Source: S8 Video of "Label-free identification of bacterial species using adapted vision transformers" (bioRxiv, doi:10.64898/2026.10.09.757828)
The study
The authors grow bacteria in narrow microfluidic traps ("mother machine" type), film them by phase contrast, and train deep learning models to name the species from the time-lapse. They also test the model on images filtered to imitate a microscope with lower numerical aperture (NA).

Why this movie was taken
It shows one example recording at every NA level tested. The bacterium is Enterobacter cloacae, clinical isolate EL4822, from the Clear medium dataset (precultured in Mueller–Hinton medium, imaged at 30 °C under flowing medium). There is no stain, fluorescent marker or drug; grey levels are phase contrast. All 15 vertical strips are the same recording: the leftmost is unfiltered (100× oil objective, NA 1.45), and the others are computed by Fourier-domain filtering, from NA 1.40 to 0.10 left to right. Differences between strips are therefore due to processing, not biology. One frame every 2 min, 0 to 118 min (clock at top right). No scale bar; the cropped trap width is about 1.45 µm.

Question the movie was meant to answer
How do the cells in the trap look over time, and what detail can be seen at each simulated NA?

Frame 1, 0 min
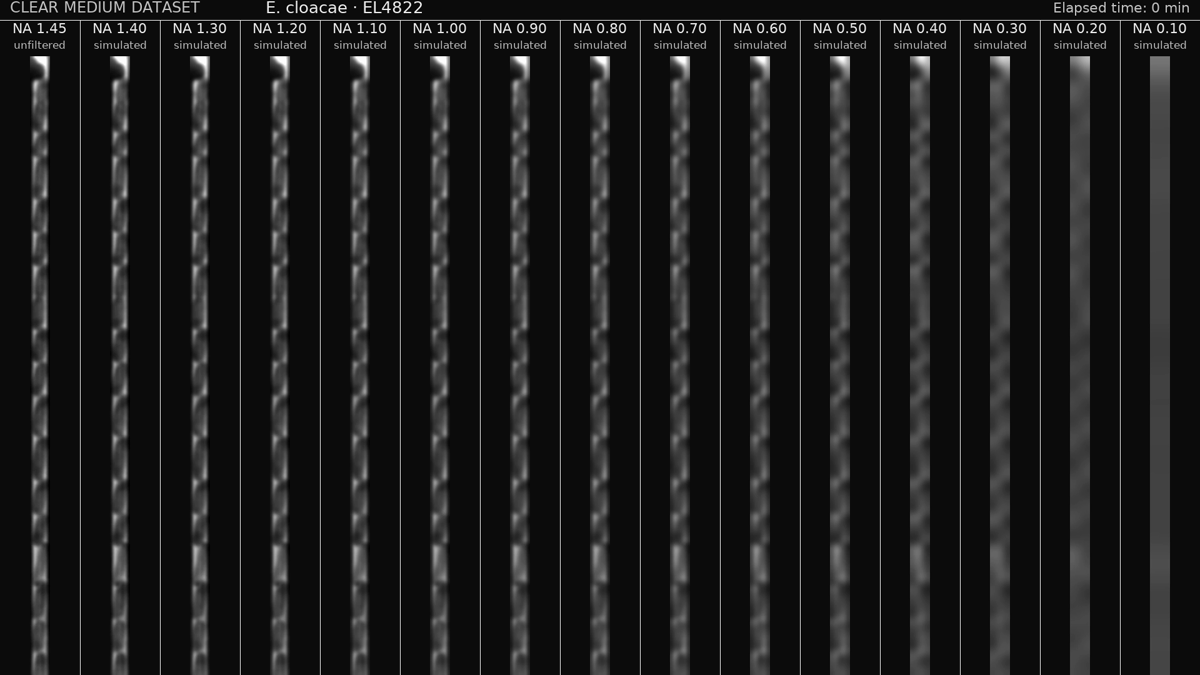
A single file of *Enterobacter cloacae* fills the trap, a channel barely wider than one cell. This Gram-negative rod elongates by inserting new wall along its sides, then divides at mid-cell, where in related enterobacteria the FtsZ ring directs septum building. At one end a fixed dark stop juts from the wall and leaves a bright gap beside it. In this type of chip such a stop holds cells back while letting medium pass along the trap (PMC12416834), so the cells are probably fed along the file. Because they can only grow lengthwise, each one's growth should push its neighbours away from the stop until some leave at the open end. No drug is present, so the movie probes undisturbed growth, division and packing, the shape and timing cues a classifier could use to name the species.

At 0 min the trap already holds roughly 16 cells packed end to end. Phase contrast shows their dense cytoplasm as darker bodies, with bright wedges where rounded poles leave gaps; the slanted junctions suggest that the rods lie slightly tilted. Taking the trap width as scale, most cells are about 2–3 µm long, but one in the upper half reaches about 5 µm and has a faint mark near its middle, possibly an early septum. This mix suggests unsynchronised cell cycles. One cell lower down is paler, perhaps less dense or differently focused. Single cells stay distinguishable to about NA 0.6, blur into bands near 0.4, and are lost by 0.1; growth cannot be judged yet.

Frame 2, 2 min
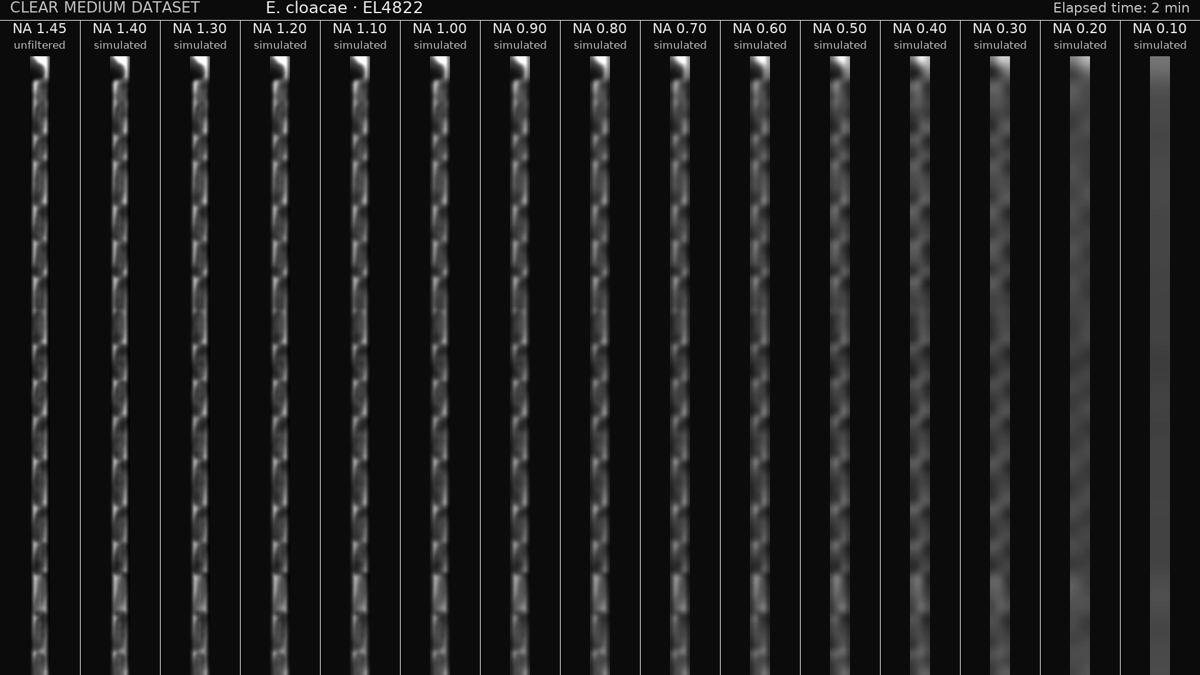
The file is growing throughout its length, and the cells' combined elongation drives it toward the trap's open end. The cell beside the stop hardly moves, while displacement builds up cell by cell to about 2–2.5 µm near the exit, roughly one cell length, so about one cell's worth has left the view. This gradient fits many cells each adding wall rather than the whole file sliding in the flow, and it shows that the stop is a closed end for the cells, even though medium can probably pass it. The file stretched by about 6% in 2 min, which would mean a doubling time near 20–25 min, though one interval gives only a rough estimate.

The long cell now shows a clearer mark across its middle, strengthening the case for a septum. The envelope is probably constricting there, but the daughters are not clearly separated yet. The paler cell moved with the file and stayed pale, so its contrast belongs to that cell, not to a fixed spot in the trap.

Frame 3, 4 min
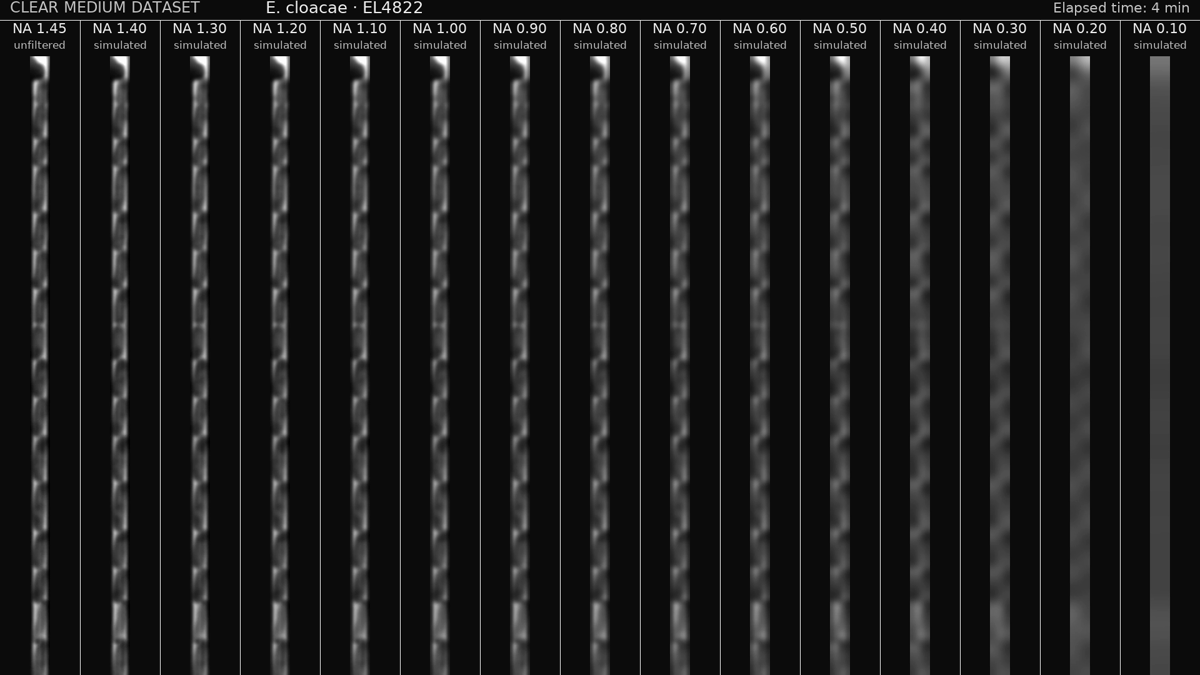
The file keeps growing at an almost steady pace. Cells near the closed end have barely moved, while those just above the pale cell have been pushed about 2 µm toward the exit, so nearly another cell length has left the view. Each stretch of the file lengthened by a similar 5–6%, which supports growth shared by most cells and puts the doubling time nearer 25 min.

The long cell is constricting further: its mid-cell mark is sharper, with bright notches at both sides where the envelope has probably folded inward. The mark runs straight across, unlike the slanted junctions between other cells, so the two halves are probably still joined and have not yet rounded their new poles and tilted past each other. At this stage in related enterobacteria, septal wall is being built and then split.

The pale cell is the exception, because it has essentially stopped growing. It has lengthened only about 1% since 0 min, within error, while the two cells above it gained 10–11% and the one beyond it nearly 7% in the first 2 min. Pale contrast together with no growth suggests a damaged or dying cell that has lost some of its dense contents, and it is simply being carried along by its neighbours. No viability marker was used, so its state remains a guess.

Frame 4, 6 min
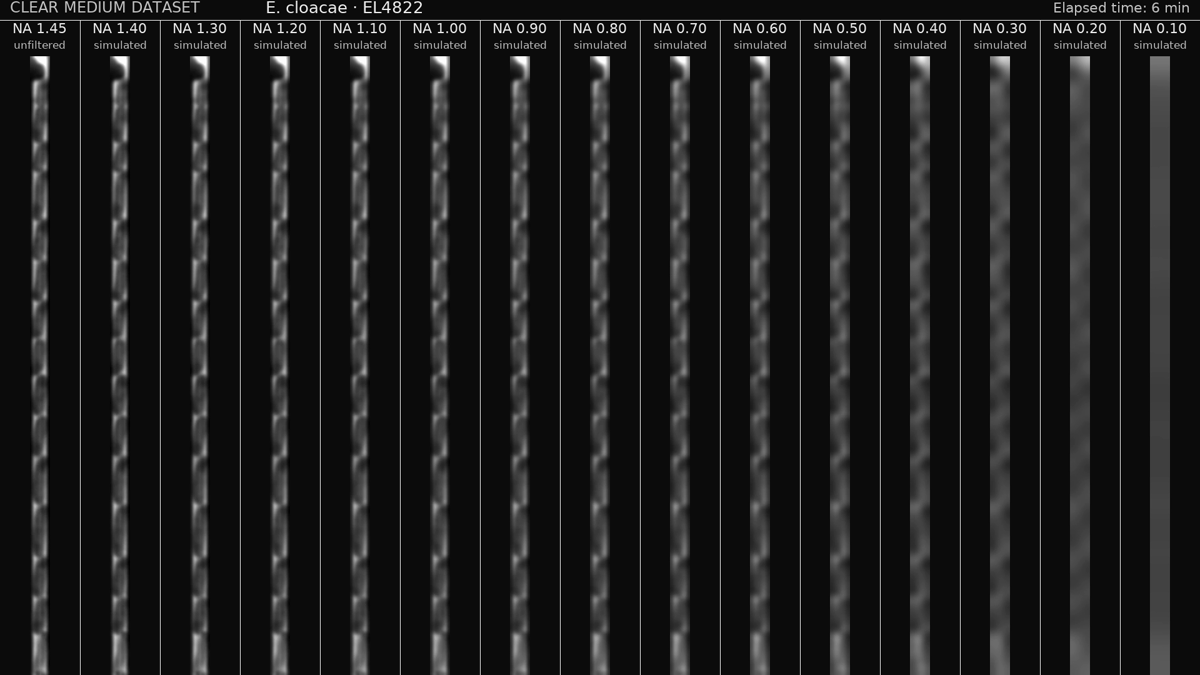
The long cell is completing division. Its straight mid-cell mark has become a slanted junction with a bright wedge mainly on one side, much like those between other neighbours. The new poles are probably rounding as septal wall is split, letting the halves tilt past each other. Phase contrast cannot show when the cytoplasms sealed, so this marks visible separation rather than the moment of division. Both halves are about 2.5–2.7 µm long, as expected from a septum placed near mid-cell.

Growth did not pause: the dividing pair together lengthened by about 6%, similar to the rest of the file, so wall was still being added while the poles formed. The file pushed the pale cell about 2.3 µm further toward the exit, keeping the estimated doubling time near 24 min. The pale cell's far end has reached the edge of view with its length still almost unchanged since 0 min, so it still appears not to grow. The cell three places above it is now nearly 4 µm long without a clear constriction, so it is probably earlier in its cycle.

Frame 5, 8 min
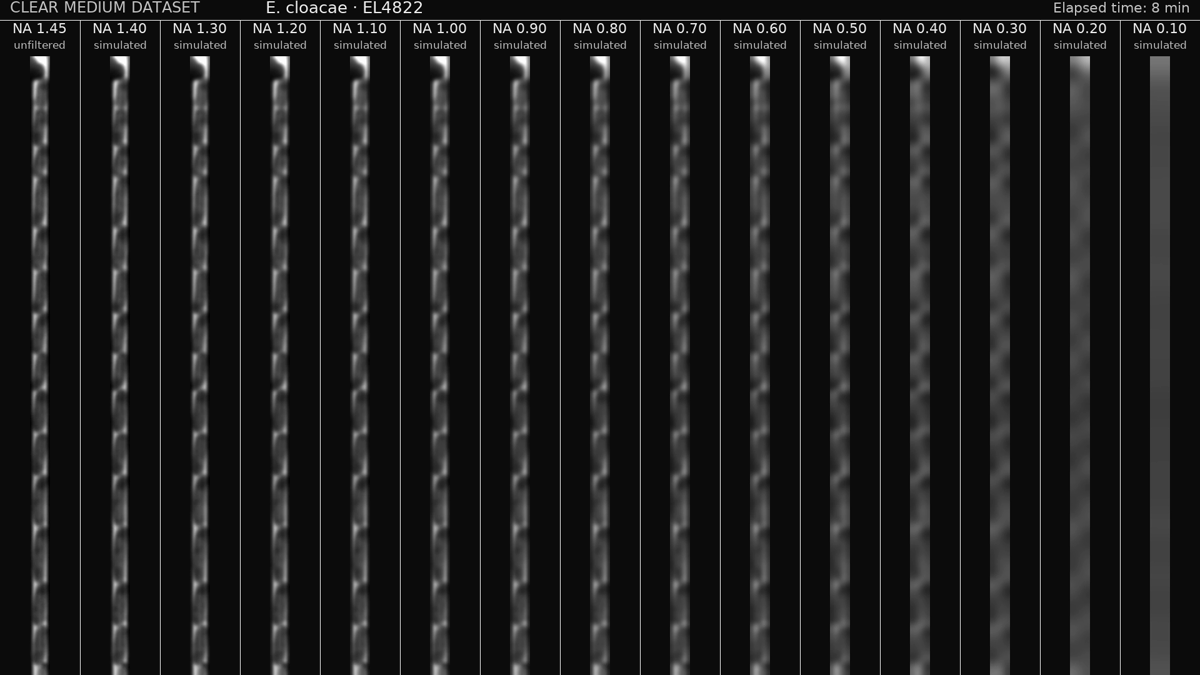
The file keeps growing, and the two daughters now look like separate neighbours. Bright gaps at their shared junction are more distinct, with rounded dark ends on both sides, supporting the reading that the new poles have finished shaping. The pair lengthened only about 3–4%, though that is close to the measurement error, so a brief slowing after division is possible but not shown.

Cells below the pair mostly lengthened by about 5–7%, and this stretch of the file by about 5%, putting the doubling time nearer 25–27 min. The longest of them, three places above the pale cell, has reached about 4.2 µm. It still has no notch at mid-cell, so it is elongating without visible constriction, although a young FtsZ ring would be invisible here.

The file pushed the pale cell another 2.3 µm or so, leaving only its inner end in view. It is being cleared from the trap passively, pushed by cells that grow while it does not.

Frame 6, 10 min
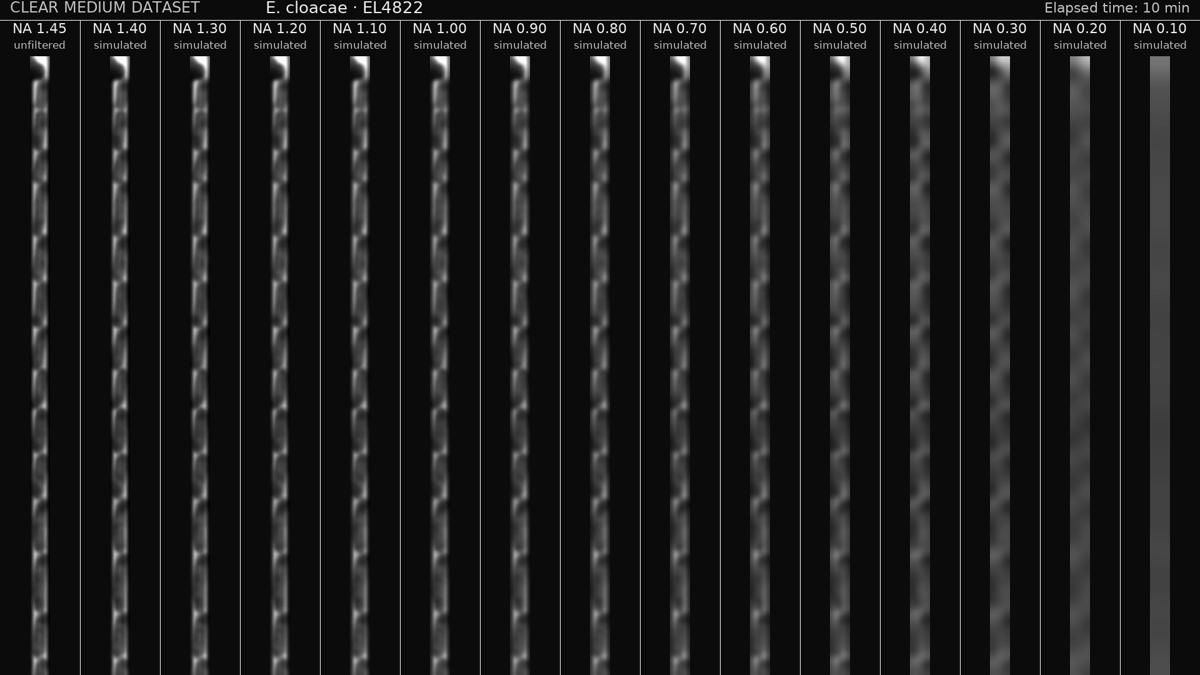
The cell nearest the closed end is probably dividing. Bright notches have faced each other across it since about 4 min. They made a faint band at 8 min and now a thin, sharper line running straight across, as the earlier long cell's septum did before its daughters tilted apart, so this septum has probably been building for at least 6 min. The whole body is about 5.3 µm long, roughly the length at which that cell was dividing. The line appears closer to the closed-end side, but the trap's bright end may hide part of that pole, so unequal division cannot be concluded.

Elsewhere growth continues without a pause. Seven consecutive cells in the lower half together lengthened by nearly 6%, most by about 4–6%, keeping the doubling time near 25 min. The longest of them has reached about 4.5 µm and still shows no clear constriction, so elongation still dominates there. Their summed growth moved the file near the exit by another 2.3–2.5 µm, about one short cell's length, pushing the last of the pale cell out of view.

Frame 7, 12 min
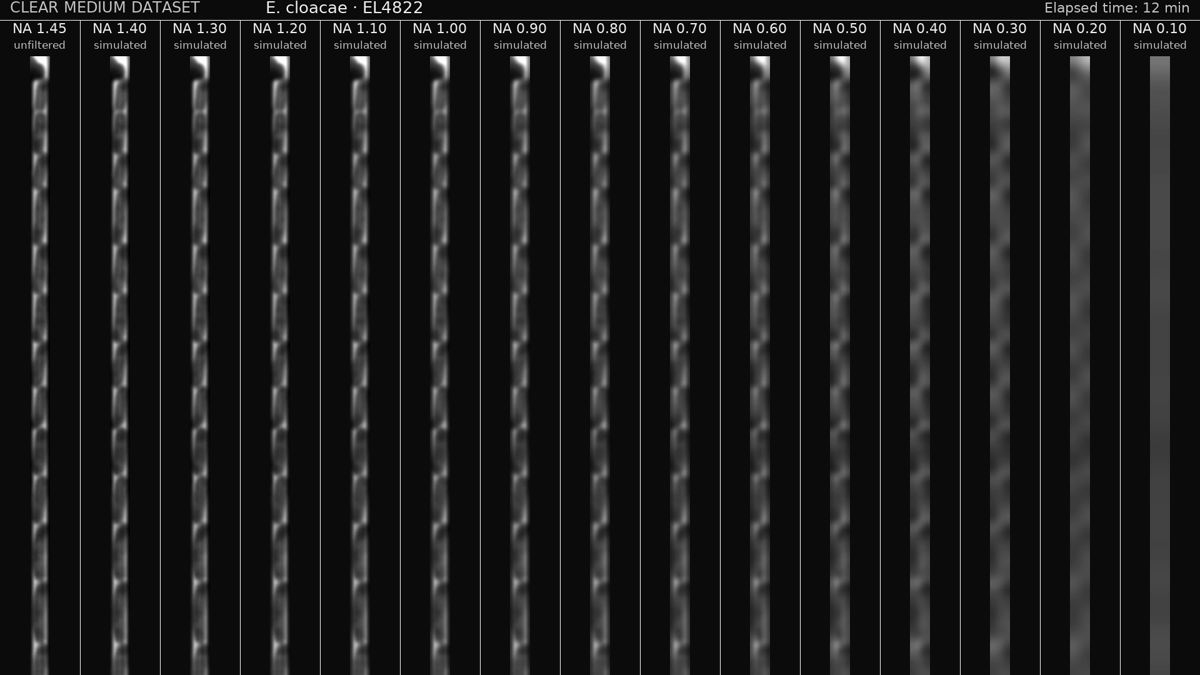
The cell nearest the closed end continues towards division while still elongating. Its straight cross-line is thinner and more distinct, and the whole body has lengthened from about 5.3 to 5.7 µm. A line that persists and sharpens as the cell grows supports a septum, where the envelope is probably being drawn inward as septal wall is built. The two parts have not tilted past each other, so they are probably still joined. Most of the gain appears on the exit side of the line, but the bright trap end still blurs the other part, so a difference in growth between them is unproven.

The rest of the file also keeps growing. From the closed end to the last complete cell it lengthened by about 6%, or a doubling time near 24 min. That last cell has reached about 4.8 µm without a clear notch, and its far end was pushed about 2.5 µm outward, carrying its neighbour's far pole out of view.

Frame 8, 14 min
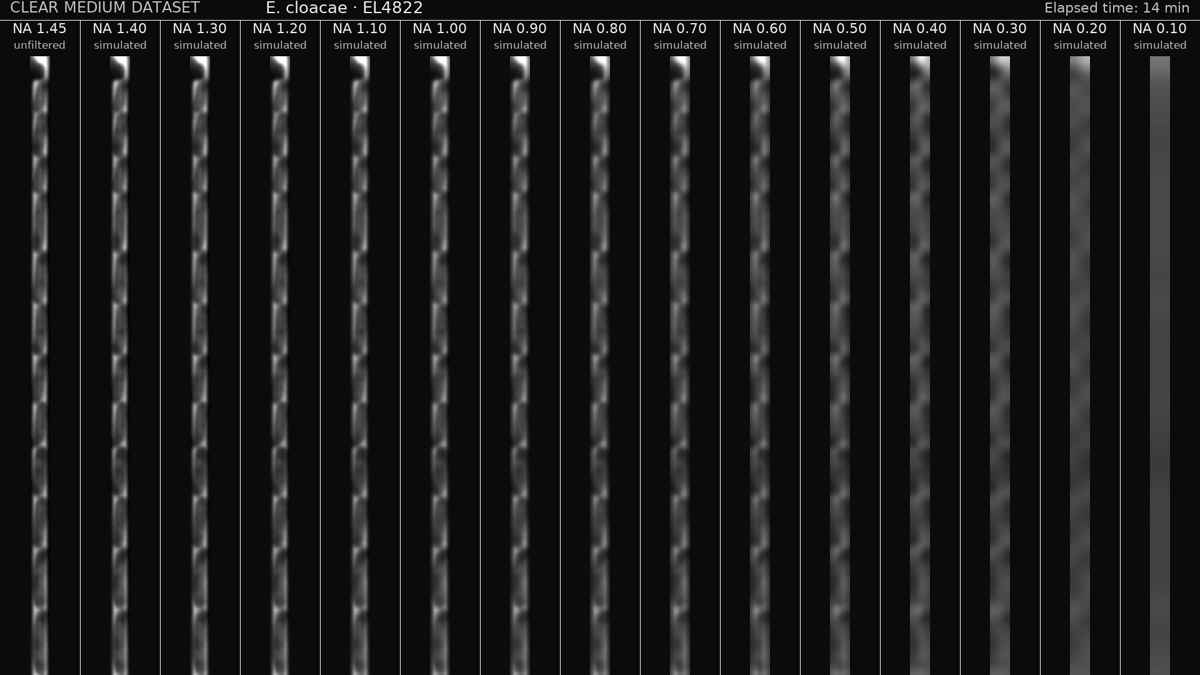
The cell nearest the closed end is now visibly separating. Its straight cross-line has turned into a slanted junction with bright wedges at opposite sides, the change seen in the earlier division about 6 min into the movie. The new poles are probably rounding as septal wall is split, so the daughters can lean to opposite walls of the trap. The exit-side daughter measures about 3.4 µm and the other about 2.4 µm, but the bright trap end may hide part of the second. Together they lengthened about 3%, less than the rest of the file but within about one to two measurement errors. The earlier pair also seemed to slow just after separating, so a brief pause is possible but unproven.

The rest of the file did not slow. Seven consecutive cells further down lengthened together by about 6–7%, and the whole file by nearly 6%, a doubling time near 24–25 min. Their growth carried the last complete cell's far end to the edge of view, still without a clear notch. Its inner neighbour, now about 4.5 µm, also shows none.

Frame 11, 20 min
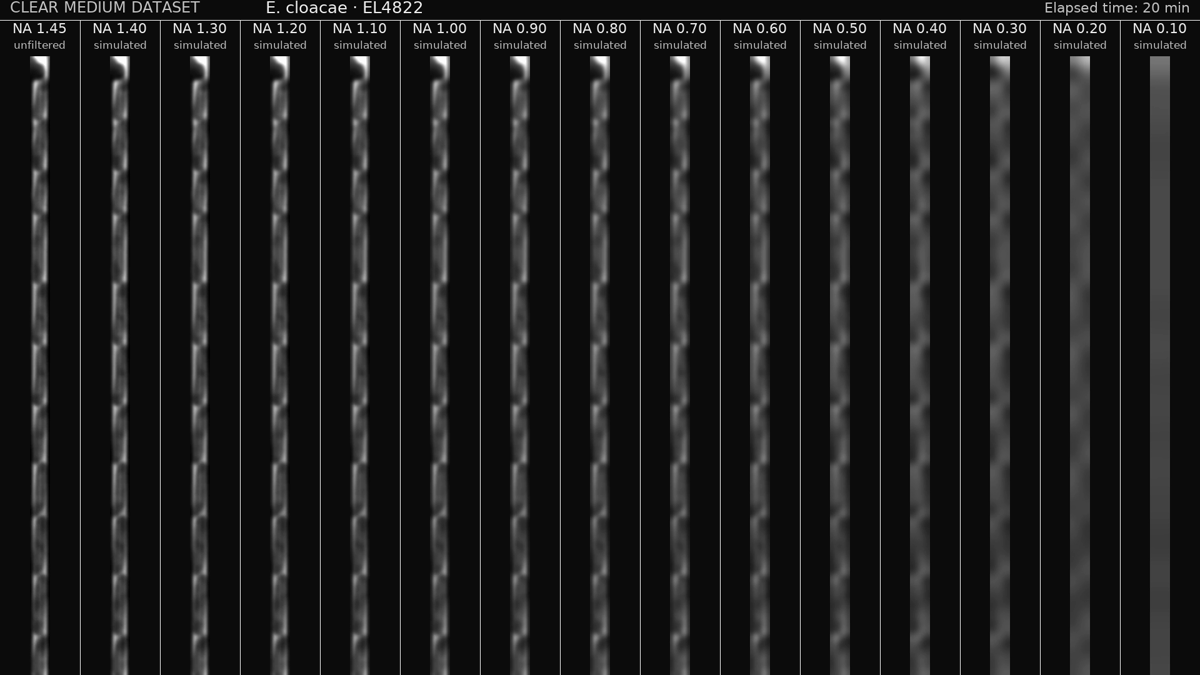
The file is in a phase of elongation without visible division. From the closed end, the same ten cells lengthened together by about 18% in 6 min, a doubling time still near 25 min, yet none shows a convincing septum. Their mean length rose from about 3.5 to 4.1 µm, and their growth pushed the tenth cell's far end about 6.4 µm outward, carrying the former last cell out of view.

Only two divisions have been visible in 20 min, while the field has gone from about 16 shorter cells to about 10 longer ones. My first reading of unsynchronised cycles therefore needs softening. Either these cells, probably close relatives, are partly in step, or most are holding division back while they grow larger; in models and experiments on related bacteria, a shift to richer medium delays division in this way (PMC10163005). The fourth cell, now about 5.1 µm, nears the length at which others divided, though a young FtsZ ring would be invisible.

The daughters at the closed end together lengthened by about 17%, so any pause after separation was brief. Their slanted junction makes a comparison between them unreliable.

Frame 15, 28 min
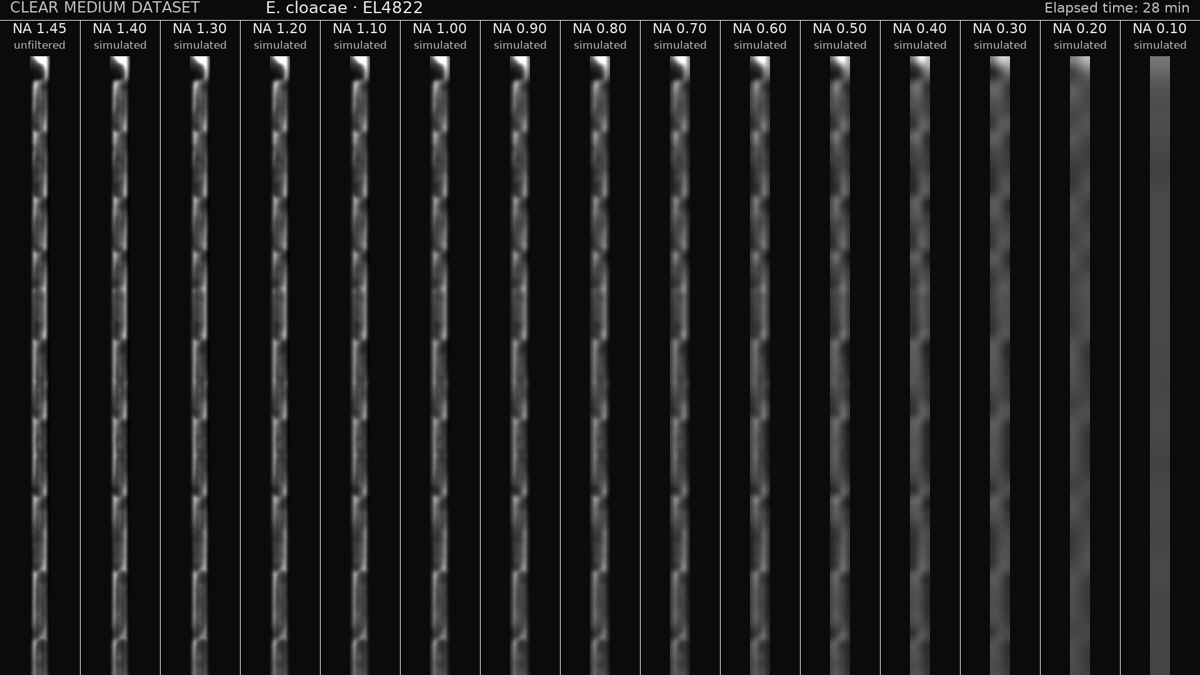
A group of neighbouring cells is now moving from elongation towards division. The fourth cell from the closed end developed a straight cross-line at about 26 min, which is sharper now and has bright edges where the envelope is probably constricting. The fifth and sixth cells show fainter mid-cell marks that persisted over the last 2 min, possibly early septa. Their close timing strengthens the idea that neighbours are partly in step.

The fourth cell has reached about 6.6 µm without visibly separating, so the roughly 5 µm I used as a guide to division is not a fixed threshold. Its line lies closer to the closed-end side, at about 43% of the length, but the slanted junctions make unequal division uncertain.

The first eight cells lengthened together by about 28% in 8 min, most by similar fractions, a doubling time of 22–23 min. Growth therefore continued through constriction and pushed the eighth cell's far end about 9 µm towards the exit, carrying the former tenth cell out of view.

